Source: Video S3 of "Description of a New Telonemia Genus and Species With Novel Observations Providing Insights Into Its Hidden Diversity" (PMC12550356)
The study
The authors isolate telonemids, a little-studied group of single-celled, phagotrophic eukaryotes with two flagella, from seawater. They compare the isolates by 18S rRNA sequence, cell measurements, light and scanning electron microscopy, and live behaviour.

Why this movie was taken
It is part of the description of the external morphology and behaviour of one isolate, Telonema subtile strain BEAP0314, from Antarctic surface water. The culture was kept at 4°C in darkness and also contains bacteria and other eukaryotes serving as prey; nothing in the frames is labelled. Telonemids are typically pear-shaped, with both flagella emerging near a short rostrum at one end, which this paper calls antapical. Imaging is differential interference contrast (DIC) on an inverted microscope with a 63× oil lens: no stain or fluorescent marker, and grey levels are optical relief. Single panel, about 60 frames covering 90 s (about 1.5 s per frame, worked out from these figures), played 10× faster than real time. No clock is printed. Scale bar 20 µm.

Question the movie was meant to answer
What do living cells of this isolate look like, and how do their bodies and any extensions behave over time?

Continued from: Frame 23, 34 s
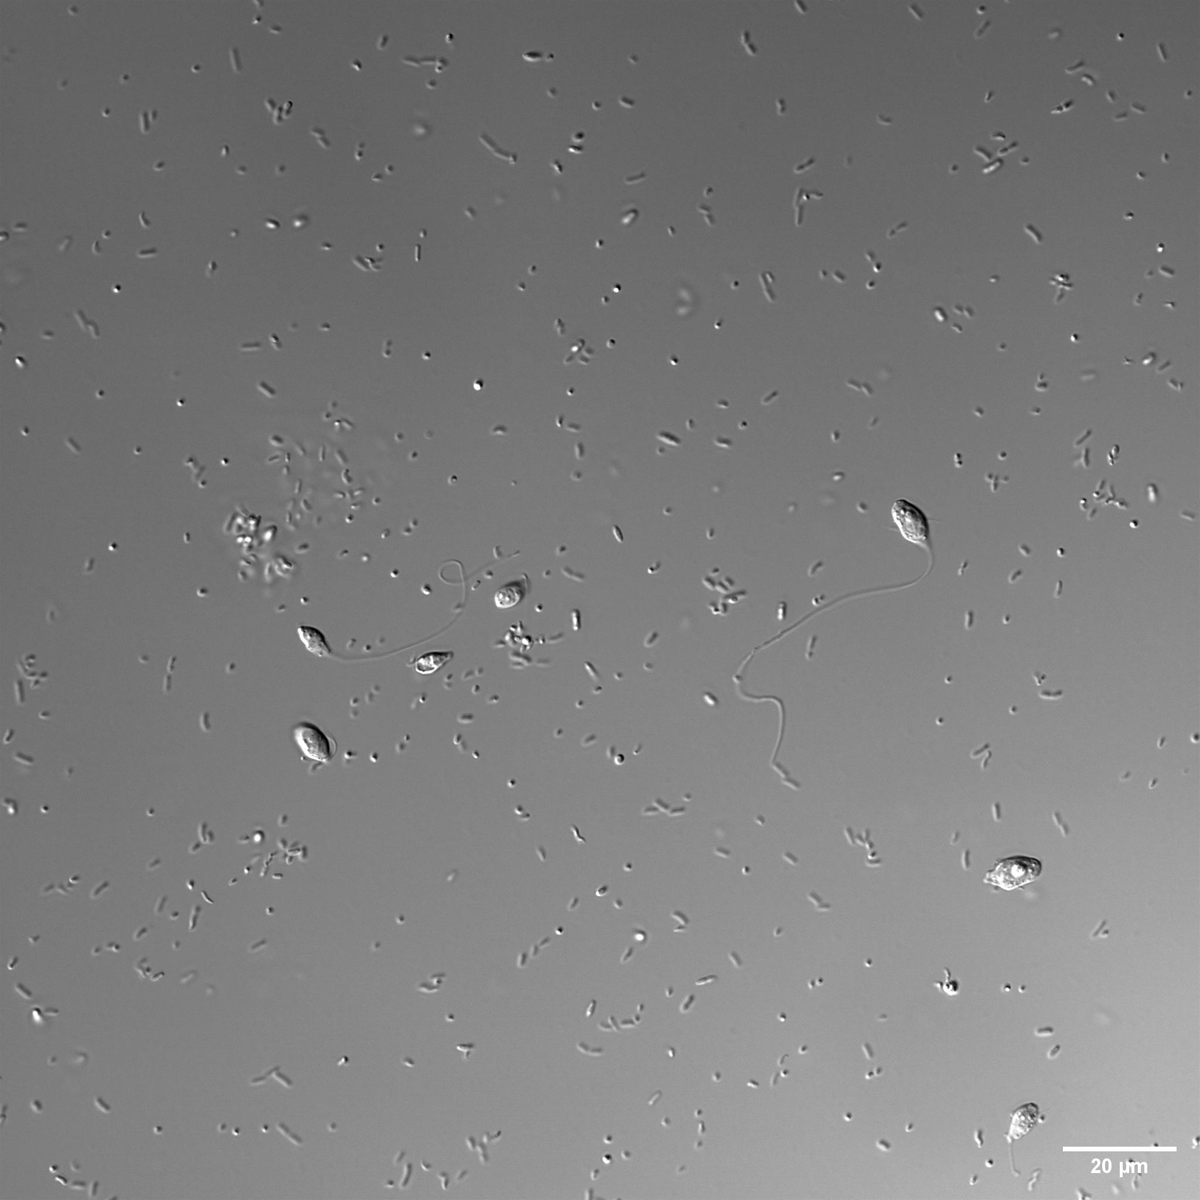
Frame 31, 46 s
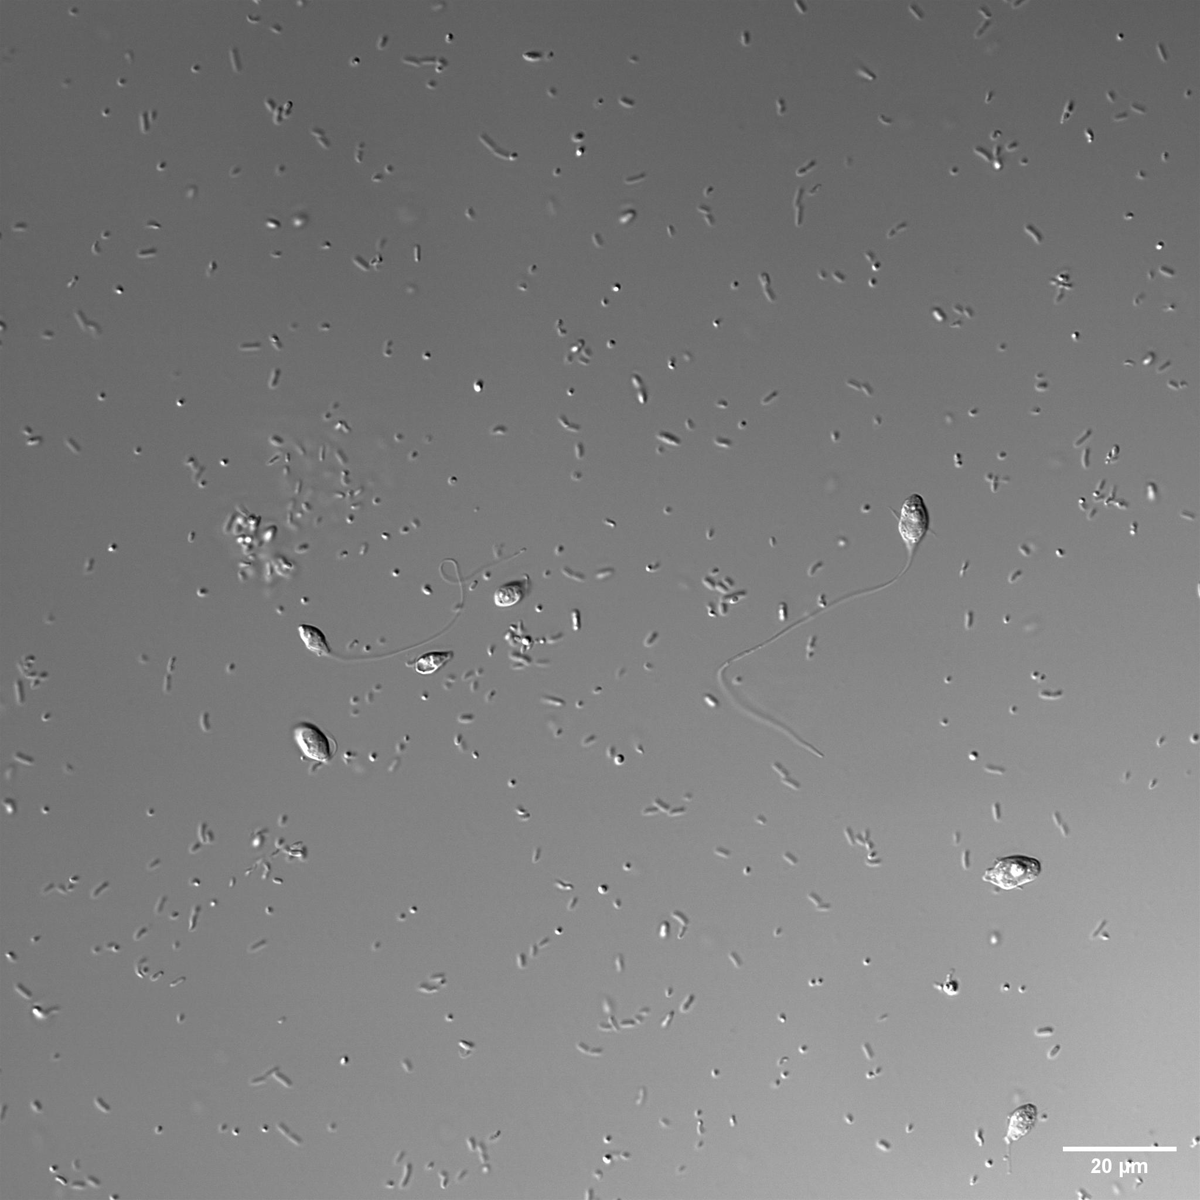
The telonemid is undoing one of its two sharp bends and turning its body as the base of the extension straightens. The bend nearer the tip opens between 34 and 38 s, leaving a straighter outer limb. The turn about 40 µm from the body persists, more rounded. Traced length stays near 65 µm, again without clear growth or retraction.

The body pivots about its middle by roughly 40°, mostly by 41 s, while the elbow near the tapered base opens. Body and base therefore seem mechanically coupled: the unbending base could be rotating the cell, or the turning cell could be straightening its base.

The flank filaments rotate with the body while staying straight, confirming attachment. Their stiffness and mid-flank position, away from the rostrum, weaken my reading of them as flagella; thin, rigid projections are now at least as plausible, although fast beating could be missed. The free end swings about 9 µm, leaving the bacterium it overlapped in place, so there was no lasting adhesion or capture.

The third, smaller cell's short thread now carries a small particle, smaller than most bacteria here. It leaves the thread's tip at about 37 s and moves some 2.6 µm toward the cell by 41 s, then lingers about halfway along. It sits to one side of the thread, so it is probably held on the outer surface, as a bacterium or debris would be, though a granule inside a local swelling is possible.

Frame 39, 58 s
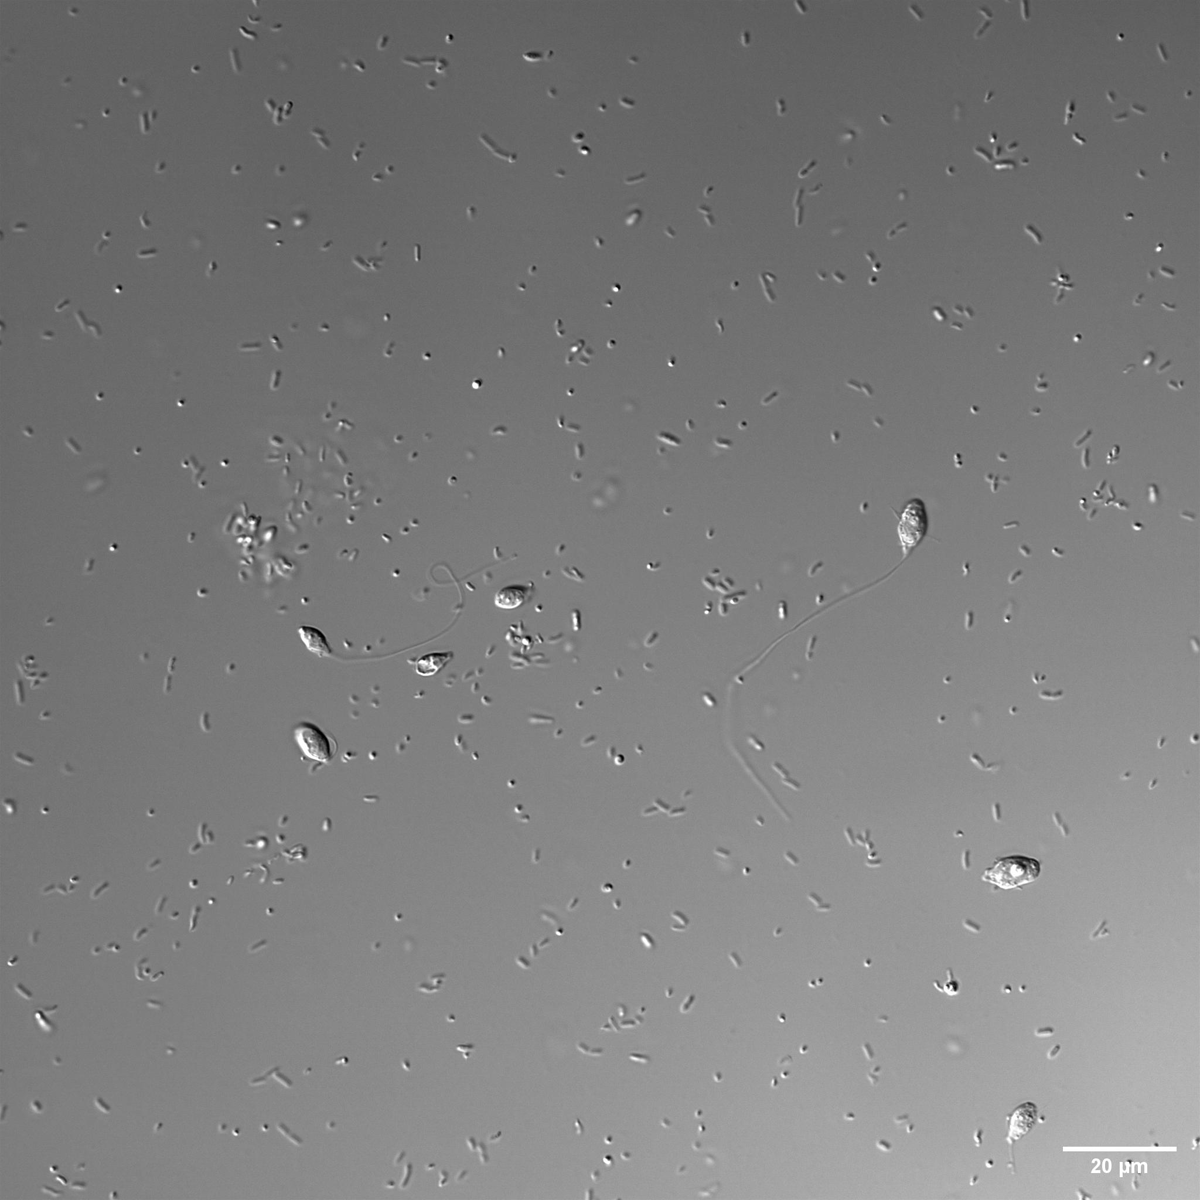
The telonemid is spreading its sharp elbow into gentler curvature and moving part of that bend outward. The elbow about 40 µm from the body softens first; by 50-52 s a second bend lies roughly 12 µm farther out while the free end stays nearly still. From 53 s the outermost limb swings about 11 µm, sweeping across a resting pair of rod-shaped bacteria that stay in place, and leaves a more open extension. Traced length remains near 65 µm, so the cell is unfolding it without clear growth. This supports slow, tipward bend movement, by active bending or elastic relaxation, although the limb between the bends defocuses and hides part of its path.

The base curve straightens while the body shifts only slightly. A short, blunt projection, probably the rostrum, now stands beside the extension, perhaps revealed by rolling or a focus change. My 14 s reading of a smooth taper may therefore have merged two structures; it is weaker evidence for a pseudopodium. A modified flagellum remains possible, although it would have to be several times longer than those reported for the species.

The straight flank filaments persist, the second cell keeps its loop, and no capture is visible. On the third cell's short thread the particle comes slightly nearer the cell at 47 s, then slides back outward by about 2 µm by 56 s. It can therefore travel both ways.

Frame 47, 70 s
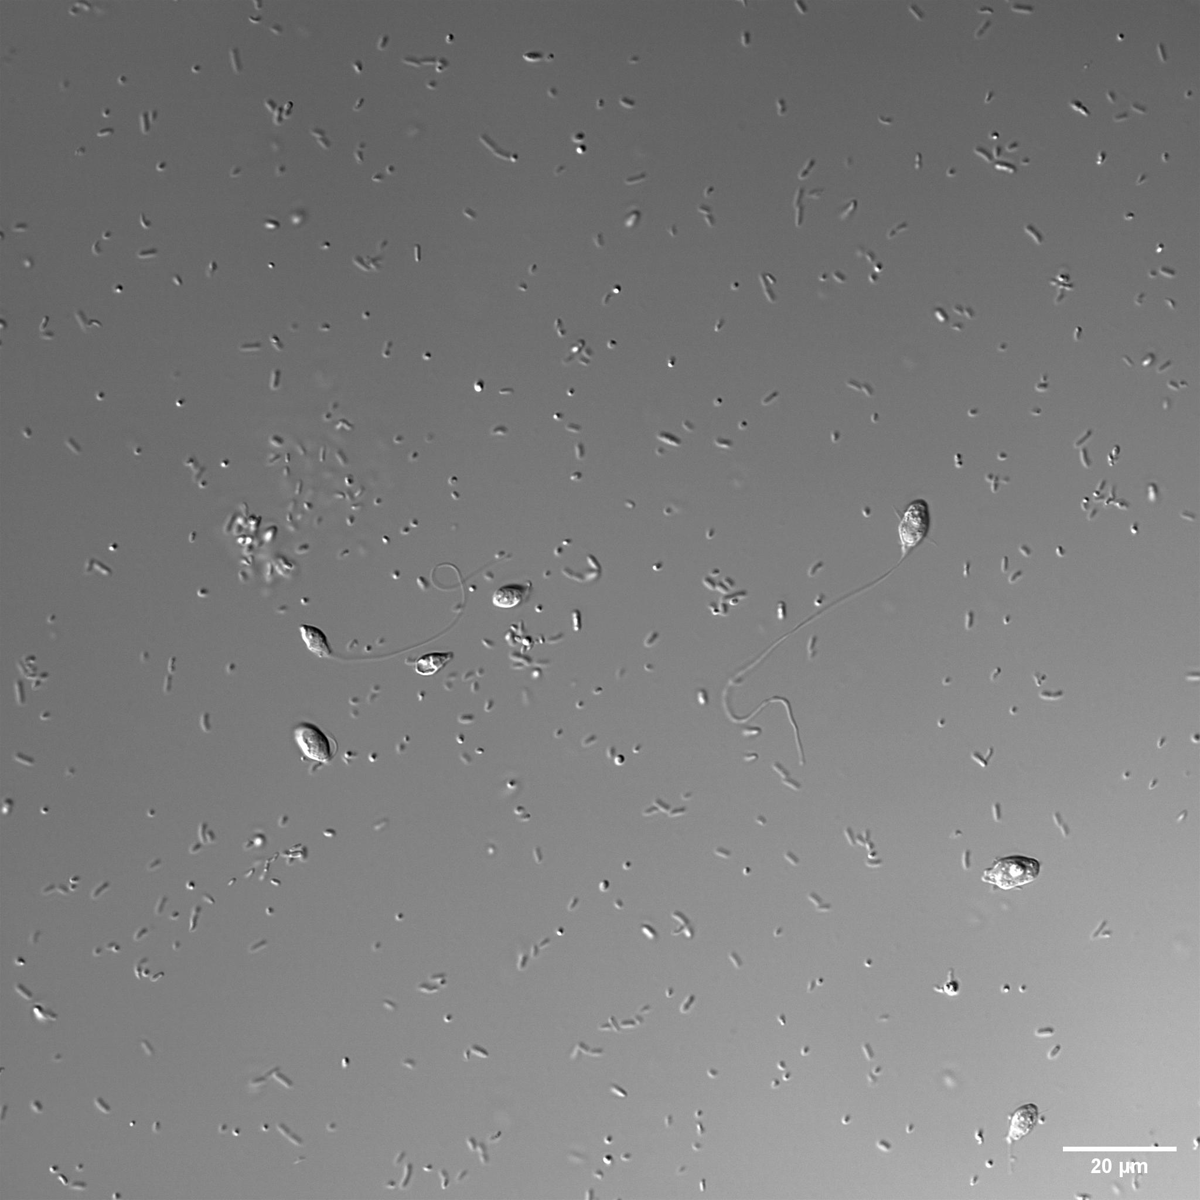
The telonemid is refolding its extension, and the bending is again concentrated in the outer third. The free end swings about 4 µm sideways by 63 s and a shallow S appears. The S sharpens abruptly through 66 s, and by 69 s it is a U-turn followed by a hook, drawing the end back roughly 9–10 µm. Traced length stays near 65 µm, so this is folding without visible retraction.

A drifting or swimming bacterium comes up to this outer part and overlaps it from 61 to 64 s, close to where the S forms. The fold then carries the extension off it, leaving the bacterium in the hollow of the bend. Contact could have provoked the fold, but the overlap may be only in projection, and one coincidence is weak evidence. No capture is visible.

The proximal 35 µm scarcely moves, which makes buckling by a push from the base unlikely. Similar quick folds formed at 17 s and 31–34 s, and their return favours force generated locally, perhaps by microtubule sliding or contraction. A flagellar axoneme could do this too, though the irregular bending is unlike an ordinary beat.

The body stays in place but rocks by 10–15°, going over and back. One flank filament has swung about 10° and curved slightly while the opposite one holds its angle, so my 46 s description of both as stiff was too strong. On the third cell's short thread the particle goes out almost to the tip by 61 s and has turned back toward the cell by 66 s.

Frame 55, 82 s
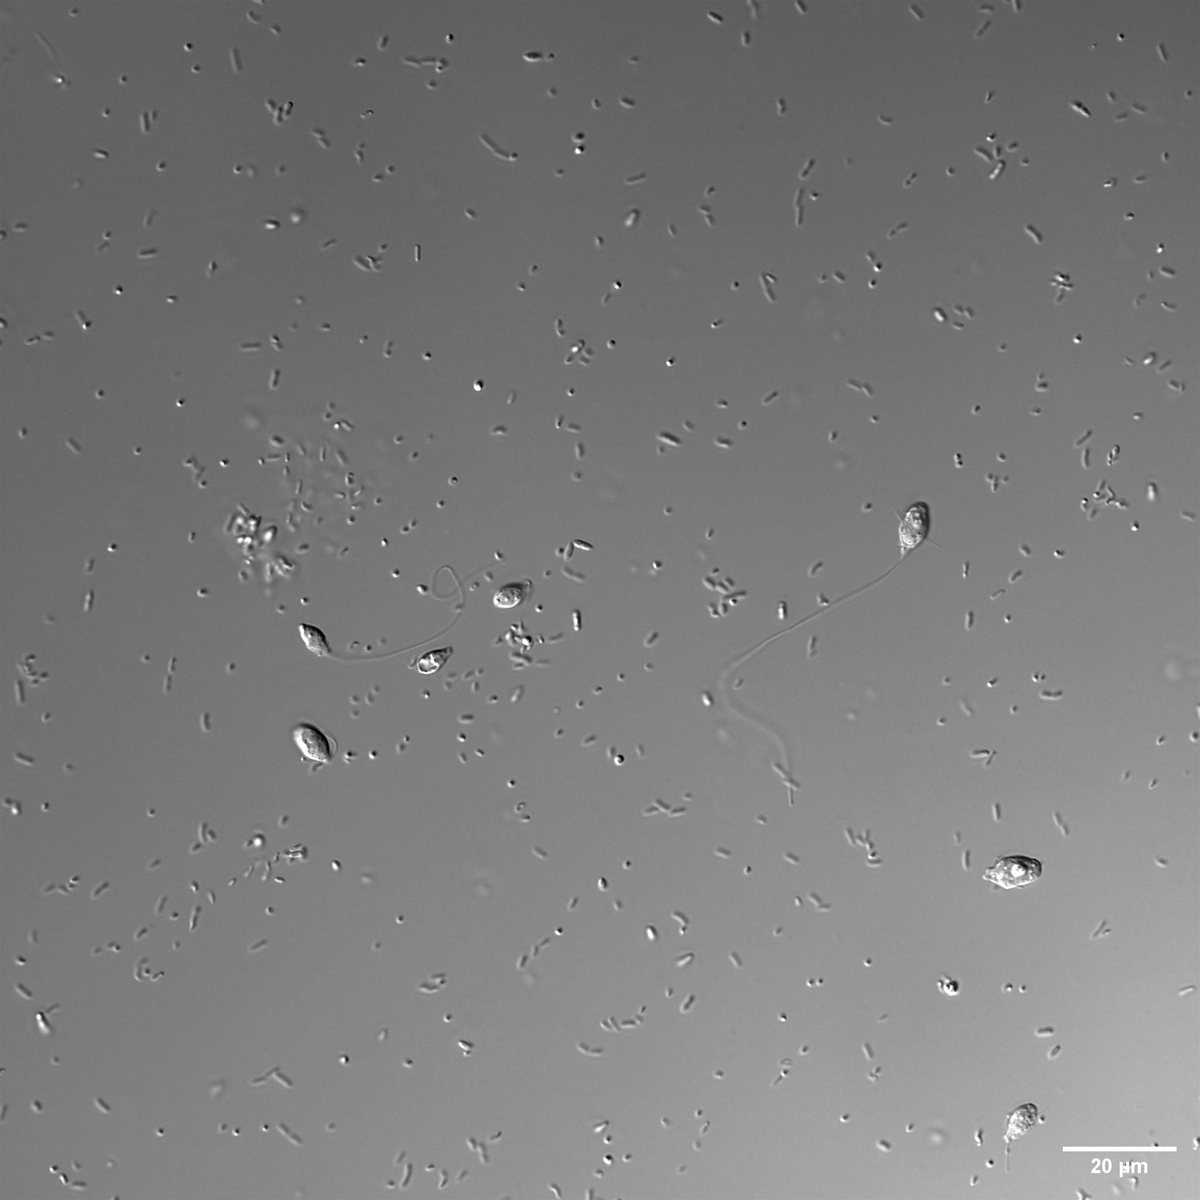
The telonemid is unfolding the hook it made at 66-69 s, and more slowly than it folded. The hook holds until about 73 s, then opens steadily into a broad S by 81 s, carrying the free end about 7 µm outward. The turn roughly 40 µm from the body remains. Traced length stays near 65 µm, allowing for blur, so the cell is again redistributing curvature, not growing the extension.

Quick folding followed by slower opening, now seen three times, suggests that an active bend forms and then relaxes, although active straightening is possible. From about 78 s the stretch beyond the turn defocuses while the end stays comparatively sharp through 81 s, so the extension is probably bending in depth as well.

The body shifts only about half a micron, again placing the change in the outer third. The free end passes alongside a stationary rod-shaped bacterium without visibly displacing it, so nothing indicates capture. The flank filaments persist.

The second cell keeps its loop, which widens and narrows slightly. A rod-shaped bacterium lies close beside the loop, and from 81 s its end lies against the loop's outer edge. On the third cell's short thread the particle creeps from the outer half to the inner half, roughly 2 µm nearer the cell.

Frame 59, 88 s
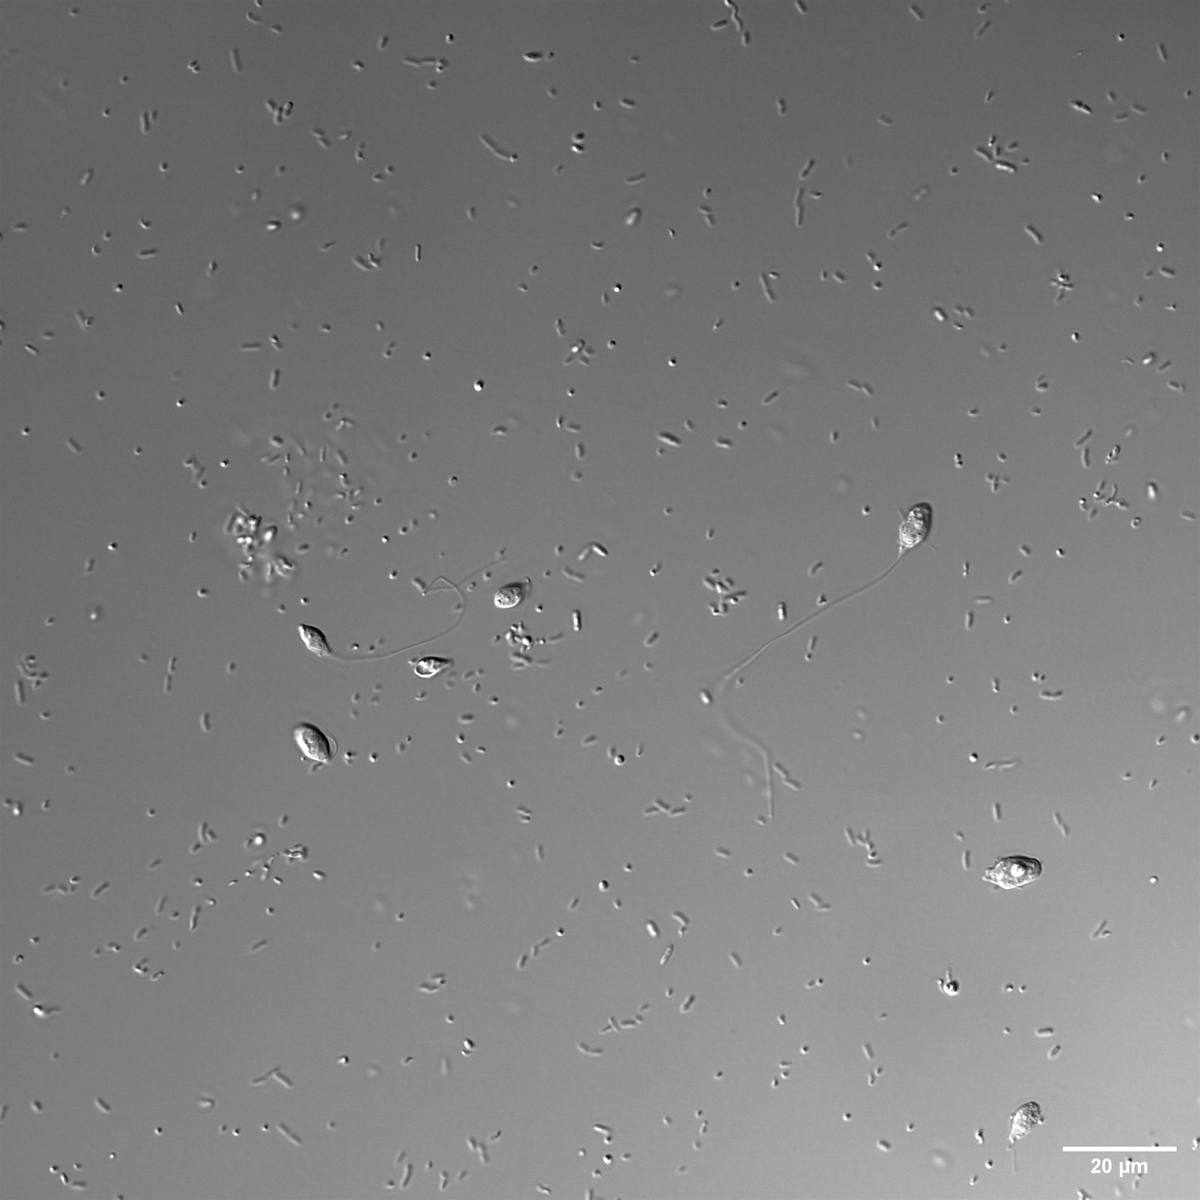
The telonemid is swinging the outermost limb of its extension instead of opening it further. The free end moves about 4 µm sideways, mostly by 85 s, then nearly stops while the bend at the limb's base sharpens into a distinct elbow. The turn 40 µm from the body stays in place and traced length remains near 65 µm, so bending is again concentrated in the outer third, without visible growth or retraction. The tip comes to rest beside a small bacterium that was already there and stays put. Contact is possible, but no capture is visible.

In the second cell, the long-persisting loop collapses into a narrow fold by 85 s while the body holds still. The rod-shaped bacterium whose end lay against the loop's edge stays at the tip of the fold through 88 s, so the fold points at it. The loop may have bent in response to touch, stuck to the bacterium or been pushed by it; a neighbouring cell that turned at the same time might also have disturbed the fluid. The bacterium is not drawn toward the cell. Local reshaping of the extension is therefore not peculiar to one cell.

The main cell's body tilts only a few degrees and its flank filaments turn the same way. Their identity, and whether the extension is a pseudopodium or modified flagellum, remain unresolved. On the third cell the particle keeps edging along the short thread and is close to the narrow end of the body by 88 s.

